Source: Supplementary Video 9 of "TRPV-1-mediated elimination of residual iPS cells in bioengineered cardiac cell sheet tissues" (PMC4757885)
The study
The authors differentiate human induced pluripotent stem (iPS) cells into cardiac cells, including cardiomyocytes and fibroblasts, and make them into cell sheets. They test whether a transient 42 °C culture or TRPV-1 agonists affect leftover undifferentiated iPS cells and the cardiac cells.

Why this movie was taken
It is the 37 °C control of an in vivo test of the sheets; a companion movie shows sheets cultured at 42 °C. Two-layered sheets cultured at 37 °C for 2 days were transplanted onto the subcutaneous tissue of a male athymic nude rat (Fischer 344, 8 weeks old). One week later the living rat was anaesthetised with 2% isoflurane and the site was filmed through a surgical microscope. Single colour view in ordinary light; no fluorescent marker or stain is described. No labels, clock or scale bar are printed, and the graft is not outlined. Frame interval and scale are not given.

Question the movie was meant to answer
What is the functional state of the transplanted tissue one week after grafting, and is any movement visible at the site, where and with what timing?

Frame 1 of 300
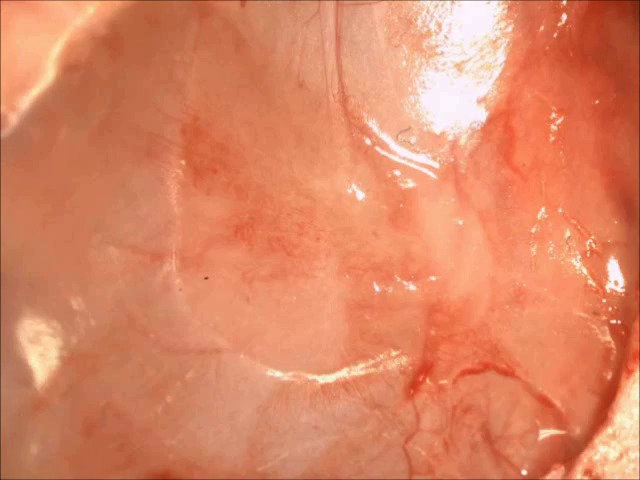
The rat's opened subcutaneous bed probably carries a human cardiac graft here, a thin two-layered sheet of iPS cell-derived cardiomyocytes and fibroblasts one week after transplantation. In such sheets, immature cardiomyocytes usually fire spontaneously: each action potential admits calcium, the sarcomeres shorten, and gap junctions spread the excitation so that the sheet twitches as a unit, while fibroblasts supply matrix and mechanical support. The athymic host lacks the T cells that would reject human cells, but its vessels must grow in to replace early nourishment by diffusion.

Haemoglobin provides the natural contrast, and the host bed is clearly vascular. Larger vessels branch through the connective tissue, and a fine, tangled, blood-rich network lies within a paler, smooth area bounded by a ridge-like margin, along which short, fine vessels are aligned. This area could be the graft with ingrowing capillaries, but it could equally be folded host fascia or healing tissue, since the graft is not marked.

One still cannot show contraction or blood flow. The test is whether a patch shortens locally and rhythmically, on its own timing, or is simply carried by the rat's breathing or arterial pulse. Undifferentiated iPS cells cannot be recognised in this view.

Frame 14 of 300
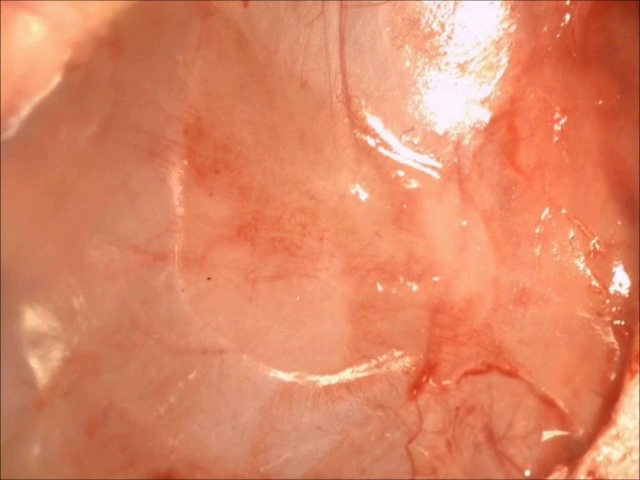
The pale area, probably the cardiac graft, seems to finish a contraction here and relax before the rat's breath takes over. The small reflections over its centre are brightest near frame 3 and gone by about 8. Meanwhile the vessels on its two sides move apart, and its area grows by about half a percent up to frame 10 or 11. Cardiomyocytes lengthening as they clear calcium would do this, tilting the wet surface as they go.

The host bed also moves. From about frame 6 to 11 host vessels, skin edge and pale area slide together by roughly half a percent of the field's width, then quickly reverse, and by 14 are displaced the other way. The muscle wall beneath would carry everything like this in a breath, although a moved skin flap is possible. Because this slide overlaps the lengthening, passive stretch cannot be excluded, and one event establishes no rhythm. The reflections are just returning at 14.

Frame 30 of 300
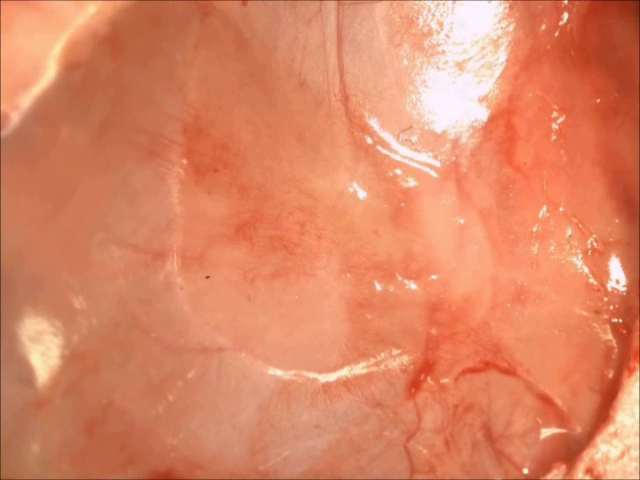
The graft candidate contracts in the respiratory pause here, for the first time apart from the breath. The rat's breath peaks near frame 17 and the host bed has settled by about 22. The pale area's central reflections, which returned as the breath rose and so may mark an earlier beat mixed with it, are gone from 22 to 27, while the area is at its longest. From 27 to 30 the reflections return, and vessels on opposite sides of the pale area draw together by about a quarter of a percent of their separation, although the host bed is almost still.

The return of the reflections therefore accompanies shortening, and their absence the relaxed state. Cardiomyocytes firing together and shortening would pull the sheet inward like this. Elastic recoil is a poorer fit, because the area first stays long and then shortens anew about 11 frames after the breath's peak. One such event cannot show a rhythm.

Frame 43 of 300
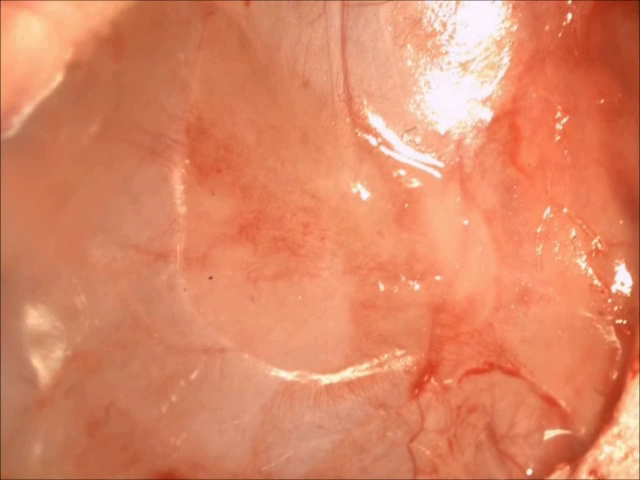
The graft candidate reaches its strongest shortening near frame 31 or 32, while the host bed is still, and then relaxes. Its central reflections peak at 32 and are gone by 36, and the vessels across the pale area move apart again. Lengthening starts by 32 to 33, slightly before the bed moves, as expected of cardiomyocytes clearing calcium; the rest of it overlaps host movement.

From about 33 to 39 host vessels, skin edge and pale area slide together by about half a percent of the field's width. They then reverse quickly and by 43 are well into the rat's next breath. The earlier breath had the same slow slide and fast reversal about 29 frames before, which supports breathing. The reflections begin to return at 42 to 43, as the breath rises, so a new contraction may be starting but cannot be separated from breathing tilt. This beat follows the one near 17 by about 15 frames; two or three events do not yet prove a rhythm.

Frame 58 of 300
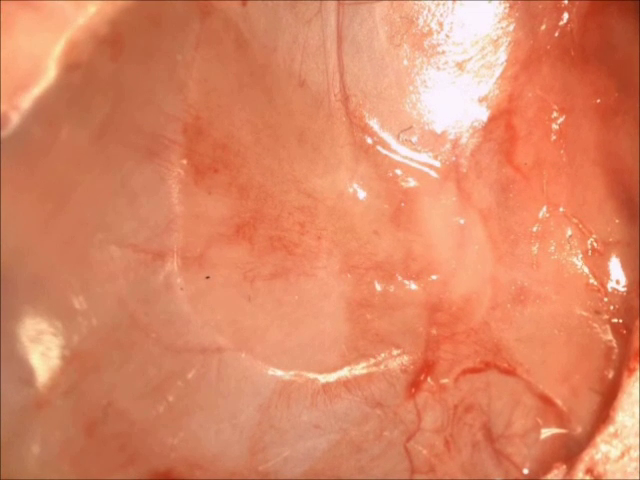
The graft candidate probably contracts with the rat's breath near frame 45, relaxes as the breath ends, and shortens again in the pause. The breath peaks at 45, about 28 frames after the last, and the central reflections are bright then too, so that contraction is masked by breathing. The reflections fade by 49 and stay absent to about 54, while the pale area is long. From 55 to 58 they return and the vessels across the area draw together, with host vessels and skin edge almost still. This last shortening is local and cannot be the breath carrying the tissue.

Contractions near 17, 32, 45 and now about 58 are 13 to 15 frames apart, as expected of cardiomyocytes firing spontaneously and fairly regularly. That is roughly two per breath, so breathing could still be triggering them. The rat's arterial pulse is a poor fit, since its heart usually beats several times per breath.

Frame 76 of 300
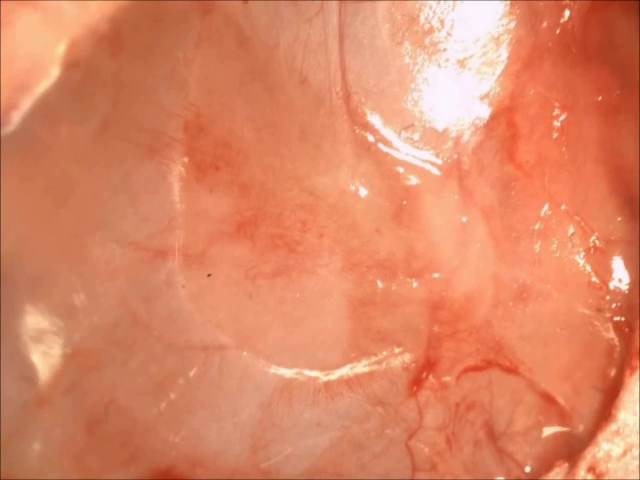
The graft candidate completes a contraction in the pause, relaxes, and probably contracts again during the rat's breath. Shortening is greatest near frame 60: the central reflections are at their brightest and the pale area's area is about half a percent smaller than when relaxed. From 61 the area lengthens and the reflections fade, to be absent from about 65 to 69. This relaxation starts just before the host bed makes its slow early slide, at about 63 to 68, but most of it overlaps that slide.

The bed then reverses, and the breath peaks near 73 to 74. The reflections return from 70 and peak at 73, so a new contraction probably coincides with the breath, although breathing tilt contributes; both are subsiding by 76. The breath keeps a rhythm of about 28 to 29 frames and the contractions come every 13 to 15. Close to two per breath, they could still be coupled to it.

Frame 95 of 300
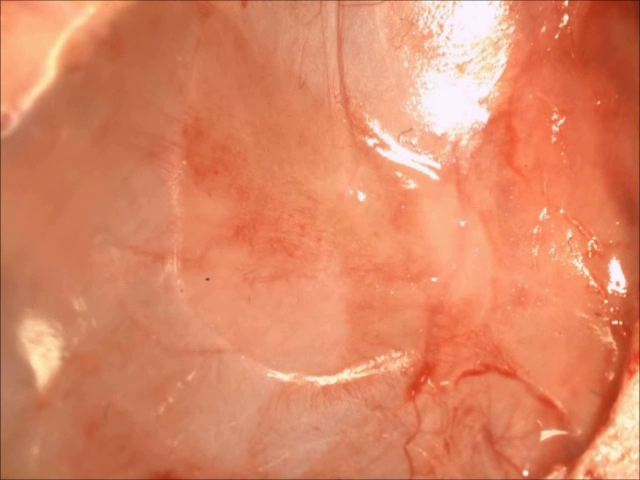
The graft candidate makes an especially clear contraction here, in the middle of the rat's respiratory pause. As the bed settles, the pale area is relaxed: its central reflections are absent from about 78 to 84 and its vessels are spread apart. From 84 to 88 the reflections return and the area shrinks by about half a percent, with tissue above, below and to either side drawn toward the blood-rich network. Host vessels hardly move meanwhile, so cardiomyocytes shortening together are the best explanation.

The area then lengthens again and the reflections fade from 90 to 93. The fading begins just before the host bed starts the slow slide that precedes each breath; by 95 that slide is under way and the sheet is relaxed. Contractions near 60, 73 and 88 keep the interval at 13 to 15 frames. They also hold the same place in the breathing cycle, so a pacemaker independent of breathing has not been shown.

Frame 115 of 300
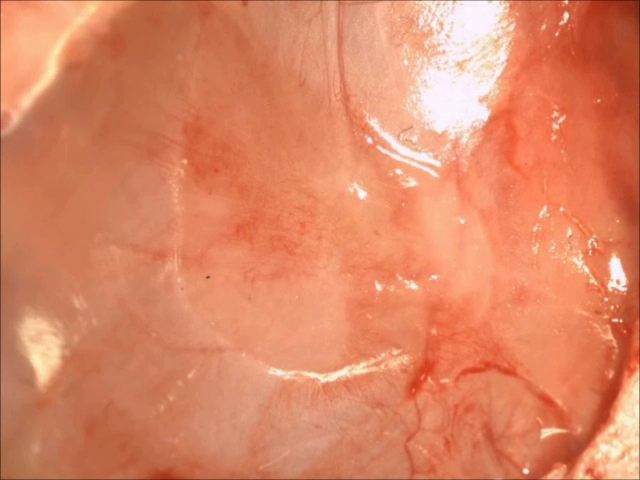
The graft candidate probably contracts with the rat's breath and then again in the pause. At 95 it is relaxed while the whole bed is still sliding toward the breath. Its central reflections start returning at 98 and peak near 101 to 102, together with the breath, so that contraction is seen only through breathing movement. The reflections are lost by 106 and the pale area is then at its longest, to about 110. From 111 to 115 they return, and the vessels across the area draw together while host vessels lie almost still.

This second shortening is local, as cardiomyocytes twitching together would be, and the reflections beside the fold change with it. The breath still comes every 28 to 29 frames and the contractions every 13 to 15. No drift between the two is evident, so triggering by each breath remains possible, but simple recoil explains a renewed shortening 10 frames after the breath poorly.

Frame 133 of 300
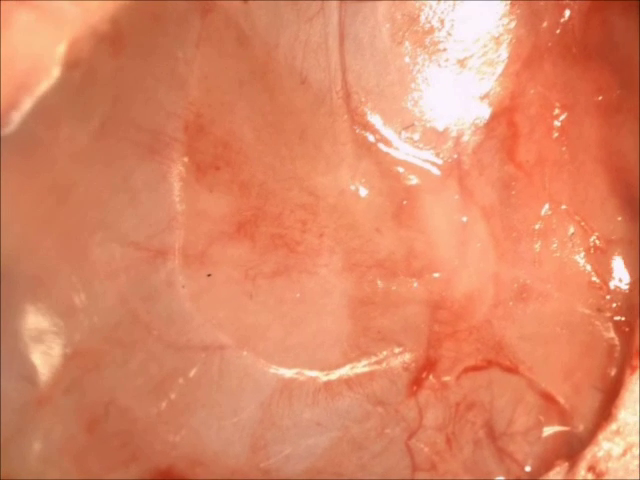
The graft candidate finishes its contraction near frame 117, relaxes, and contracts again just as the rat's breath arrives. The central reflections are bright at 115 to 117, when the pale area is smallest. They fade through 118 and are almost gone from 121 to 125 while its vessels spread apart. The relaxation begins before the host bed has moved appreciably; from about 119 to 126 the whole bed makes its slow slide, so later lengthening overlaps it.

The reflections return from 126 and peak at 129, as the bed reverses into a breath that peaks near 130. Tissue above and below the pale area draws together then, which suggests a real contraction, but it cannot be separated cleanly from the breath. By 133 the reflections have nearly gone again. This contraction follows the last by only about 12 or 13 frames. A pacemaker near twice the breathing rate and one triggered by stretch would still look alike.

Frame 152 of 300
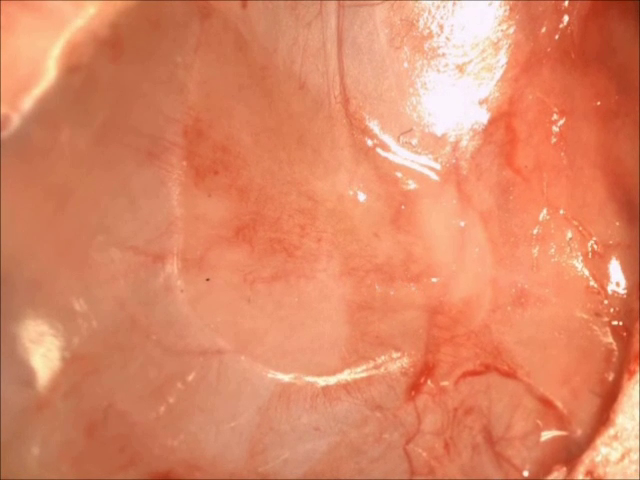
The graft candidate stays relaxed unusually long after this breath and then contracts late in the respiratory pause. The central reflections are absent from about 134 to 142 and the pale area stays long. They return from 143 and peak at 147 to 148, when the vessels across the area are drawn closest together. Host vessels are almost still from 139 to 149, so the shortening is local, as expected of cardiomyocytes firing together. By 152 the reflections have gone and the sheet is relaxing, while the bed begins its slow slide toward the next breath.

This contraction peaks about 19 frames after the one near 129, against the usual 12 to 15, and begins about 14 frames after the breath's peak instead of 11 or 12. The breath kept its own rhythm, so the beat has slipped against it. Such a slip favours a pacemaker within the graft over recoil timed by each breath, although one late beat is not proof.

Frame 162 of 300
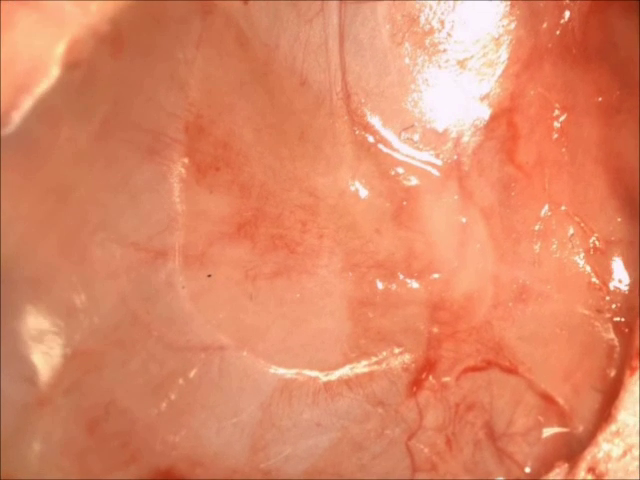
The graft candidate's beat now separates from the rat's breath. Earlier contractions coincided with the breath's peak or came just before it. Here the sheet is still relaxed as the breath rises: its central reflections are absent from 153 to 159, and the vessels across the pale area are pulled farther apart than at any earlier time, greatest at 158 to 159. The breath peaks at about 159. The reflections then return from 160 and the area shrinks sharply to 162, while the bed is falling back.

The breath thus probably stretches relaxed tissue passively, a pull the earlier contractions may have opposed, and the cardiomyocytes shorten afterwards. This contraction follows the last by about 15 frames, so the usual pace has resumed after one long interval. That weakens simple recoil and favours a graft pacemaker that was once delayed. Stretch at the peak could still have triggered this beat.

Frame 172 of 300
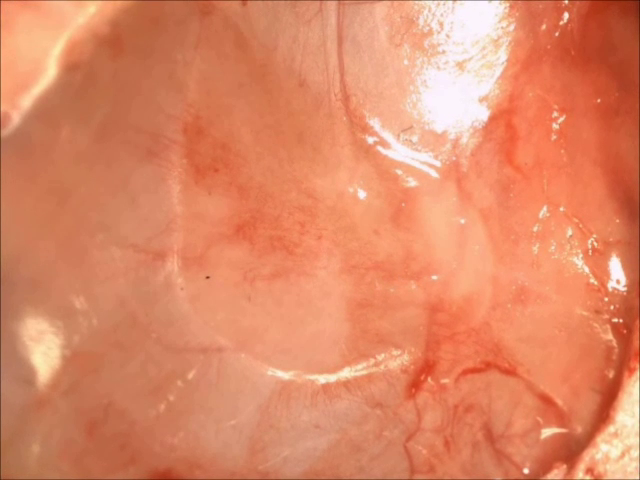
The graft candidate relaxes from its late contraction, and its beat stays shifted against the rat's breathing. The pale area is smallest and its central reflections brightest at about 163, when the breath is already falling away. The reflections fade from 165 and are gone by 168. The vessels across the area spread apart again by 168 to 172, while the host bed settles until about 167 and then lies almost still. The lengthening continues into this still period, as expected of cardiomyocytes clearing calcium.

After earlier breaths the reflections were half lost within 2 or 3 frames of the peak; this time it takes nearly 7. The contraction near 163 came about 15 frames after the one near 148, so a single long interval reset the timing and the usual pace returned. That pattern suits spontaneously firing cardiomyocytes better than fascia recoiling after each breath. At 172 the sheet is relaxed, and no new contraction is clear.

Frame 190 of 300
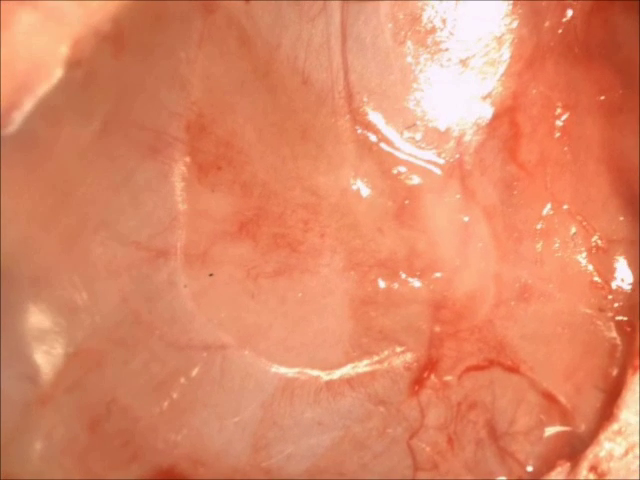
The graft candidate makes two contractions at its usual pace, one in the pause and one after the rat's breath. From 173 to 177 its central reflections return and the vessels across the pale area draw together, while the host bed lies almost still. Relaxation follows: the reflections fade from 178 and are gone by about 182, as the bed starts its slow slide. The breath peaks near 188, and just before it the relaxed area is again stretched, longest at about 187. The reflections then return, and the area is shrinking by 189 to 190.

Peaks near 163, 177 and 190 restore a 13 to 14 frame spacing. The beat also keeps its later place in the breath, because the shortening again follows the passive stretch instead of coinciding with it. Persistence of the shift favours a cardiomyocyte pacemaker that was delayed once, although two beats per breath could still mean entrainment.

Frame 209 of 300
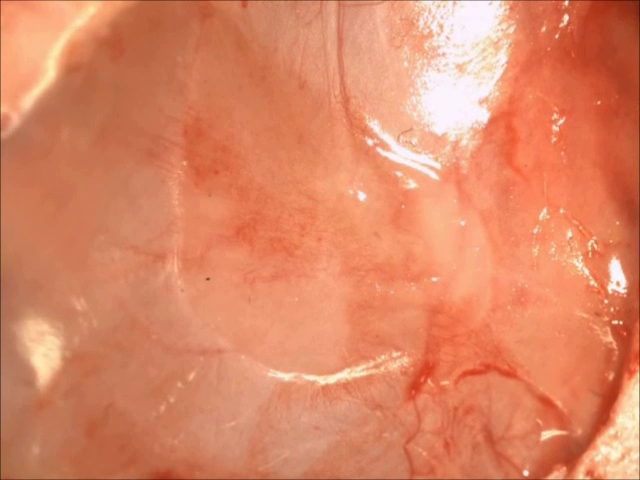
The graft candidate relaxes as the rat's breath settles, contracts once more in the pause and relaxes again. The central reflections fade by 193 to 194 and are absent from about 196 to 200, when the pale area is long. From 201 to 205 they return and the vessels across the area draw together, with host vessels scarcely moving. This shortening is therefore local, as expected of cardiomyocytes firing as a group. Lengthening begins at 206, slightly before the bed starts to slide, and by 209 the reflections are gone.

This contraction begins about 14 to 15 frames after the breath's peak, like the one near 177 and later than in the early cycles, where it began at 11 or 12. The slip has lasted without growing. Intervals remain about 14 to 15 frames. A graft pacemaker still fits best, but a stable two-to-one relation leaves entrainment by stretch possible.

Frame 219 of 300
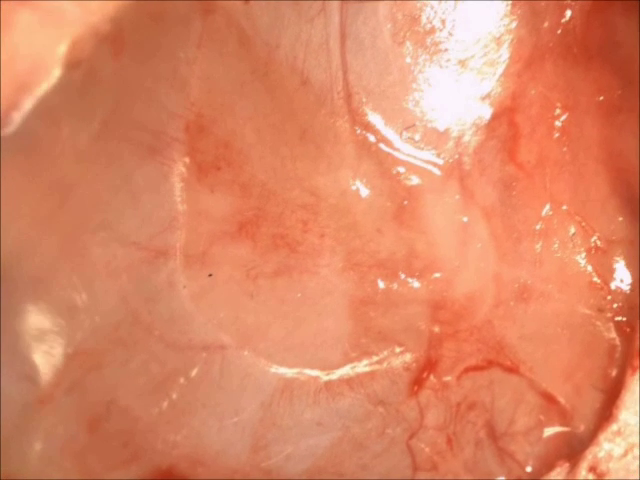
The graft candidate is relaxed as the rat's breath begins and contracts around its peak. The central reflections are absent from about 209 to 213. Over much of that time the host bed is already making its slow slide, greatest at 211 to 213, so the whole site is not at rest. The bed then reverses and the breath peaks near 216. The pale area is stretched longest at 214 to 215, then shrinks to a minimum at about 218 as the reflections return and brighten. By 219 they are beginning to fade.

The shortening occurs while the breath is falling away, so cardiomyocyte contraction is likely, but recoil from the breath's stretch adds to it and the two cannot be timed separately. The contraction follows the last by about 13 to 14 frames, and the breath comes about 28 to 29 frames after its predecessor. Stable two-to-one coupling therefore remains possible.

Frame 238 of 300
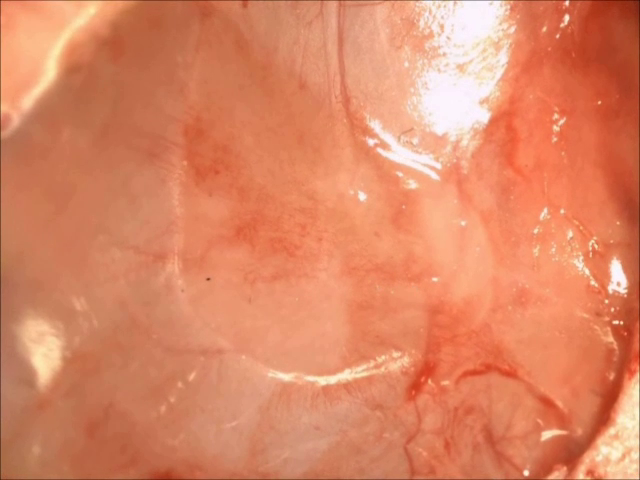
The graft candidate relaxes after the rat's breath, contracts in the pause and relaxes again. The central reflections fade by about 222 and are absent from 224 to 227, when the pale area is long. From 228 to 233 they return and the area shrinks by about half a percent, with its vessels drawn together and host vessels almost still. This is again local shortening, as expected of cardiomyocytes firing together. By 236 the reflections are gone, and at 238 the sheet is relaxed while the bed slides toward the next breath.

The contraction begins nearly 14 frames after the breath's peak, a little earlier than the 14 to 15 of the preceding three cycles. The beat may be creeping back toward its original place in the breathing cycle, although one frame is close to the sampling limit. Wandering in both directions would suit a graft pacemaker better than recoil timed by the breath.

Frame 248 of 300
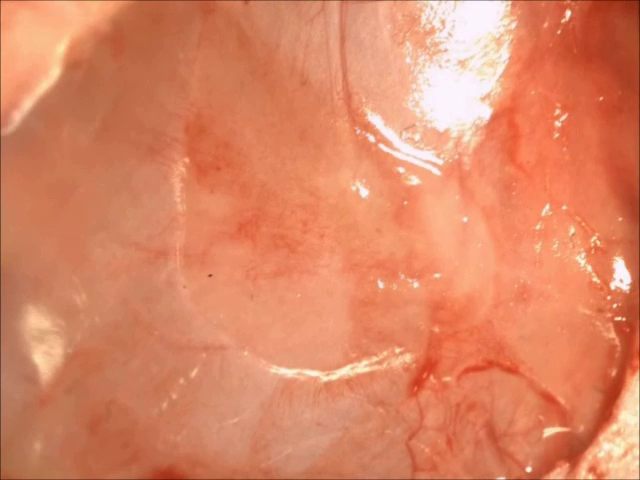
The graft candidate contracts with the rat's breath again, and its beat has crept earlier in the breathing cycle. The sheet is relaxed to about 242: its central reflections are absent and the vessels across the pale area are spread, while the whole bed makes its slow slide. The bed then reverses and the breath peaks near 245. The reflections start to return at 243, are brightest at 246 and are fading by 248, and the area is shorter from 244 to 248.

Contraction and breath therefore overlap once more, so their movements cannot be fully separated. Near 159 the reflections began returning after the breath's peak; here they return just before it. The contraction follows the last by about 13 to 14 frames, slightly under half a breath. A phase that moves later and then back favours a variable cardiomyocyte pacemaker over fixed recoil, although loose entrainment by stretch remains possible.

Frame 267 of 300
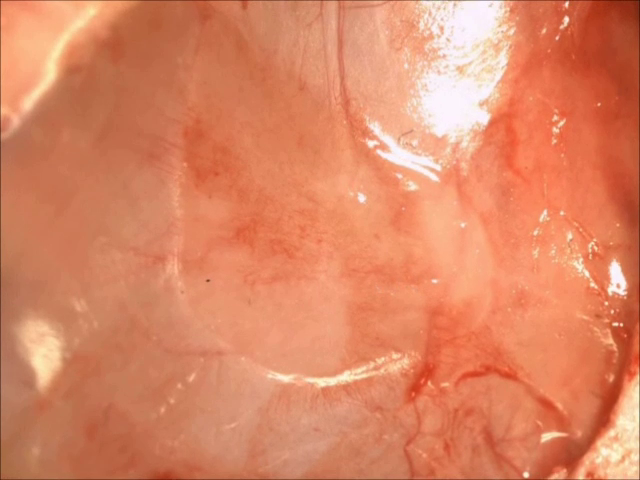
The graft candidate relaxes as the rat's breath settles and makes another clear contraction in the pause. The central reflections fade by 250 and are absent to about 255, while the pale area is long. From 256 to 260 they return and the area shrinks by about half a percent, its vessels drawn together and host vessels almost still. This shortening is local, as expected of cardiomyocytes firing together. The area lengthens again from 261 to 265 and the reflections are gone by 265, overlapping the slow slide of the whole bed, which is large by 267.

The beat has come nearly back to its early place in the breathing cycle: this contraction begins about 12 frames after the breath's peak, against 14 to 15 near 177 and 205. The breath has stayed regular throughout, so the wandering belongs to the beat. That strengthens the case for a graft pacemaker, although each step is near the sampling limit.

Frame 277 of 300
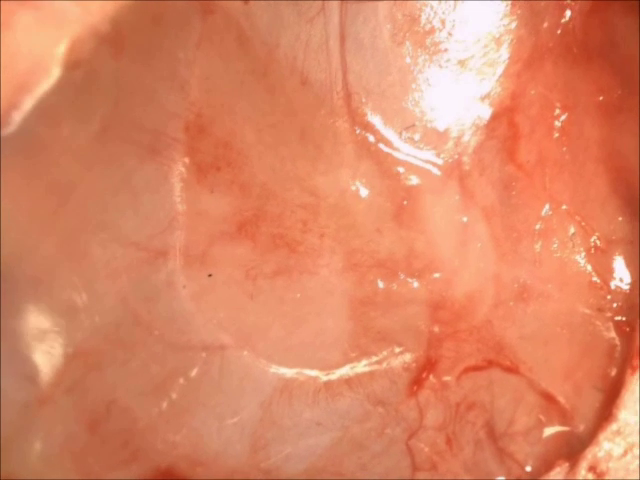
The graft candidate probably contracts together with the rat's breath, and its beat no longer advances through the breathing cycle. The central reflections are absent to about 270, while the sheet is relaxed and the whole bed is displaced by its slow slide. The bed then reverses and the breath peaks near 274. The reflections return from 271, stay bright to 276 and begin to fade at 277. The pale area is shorter from about 272 to 277 than at 268, but breathing tilt makes that shortening uneven, and the two cannot be separated here.

This breath comes 28 to 29 frames after the last, and the contraction follows the one near 260 by about 14 or 15 frames. The reflections again start to return just before the breath's peak, as they did a cycle ago, so the two-to-one relation holds. A wandering graft pacemaker still fits, but so does loose entrainment by stretch.

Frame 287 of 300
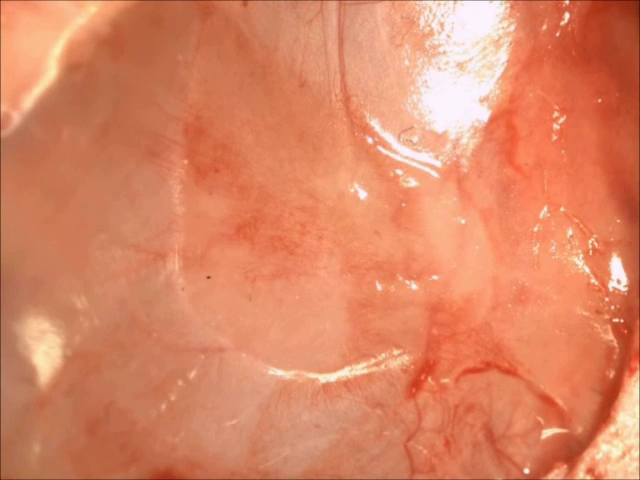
The graft candidate relaxes as the rat's breath subsides and then contracts in the respiratory pause. The central reflections fade by 278 and are absent from about 280 to 284. Over that time the pale area lengthens slightly and the host bed finishes settling. From 285 to 287 the reflections return and the area shrinks by about 0.4 percent, with the vessels on its two sides drawn together while host tissue hardly moves. The shortening is therefore local, as expected of cardiomyocytes firing and shortening together.

This contraction begins about 12 to 13 frames after the breath's peak, close to the timing near 257 and only slightly later than in the first cycles. The two-to-one relation holds for another cycle. The earlier wandering still favours a graft pacemaker, but loose entrainment by stretch remains possible.

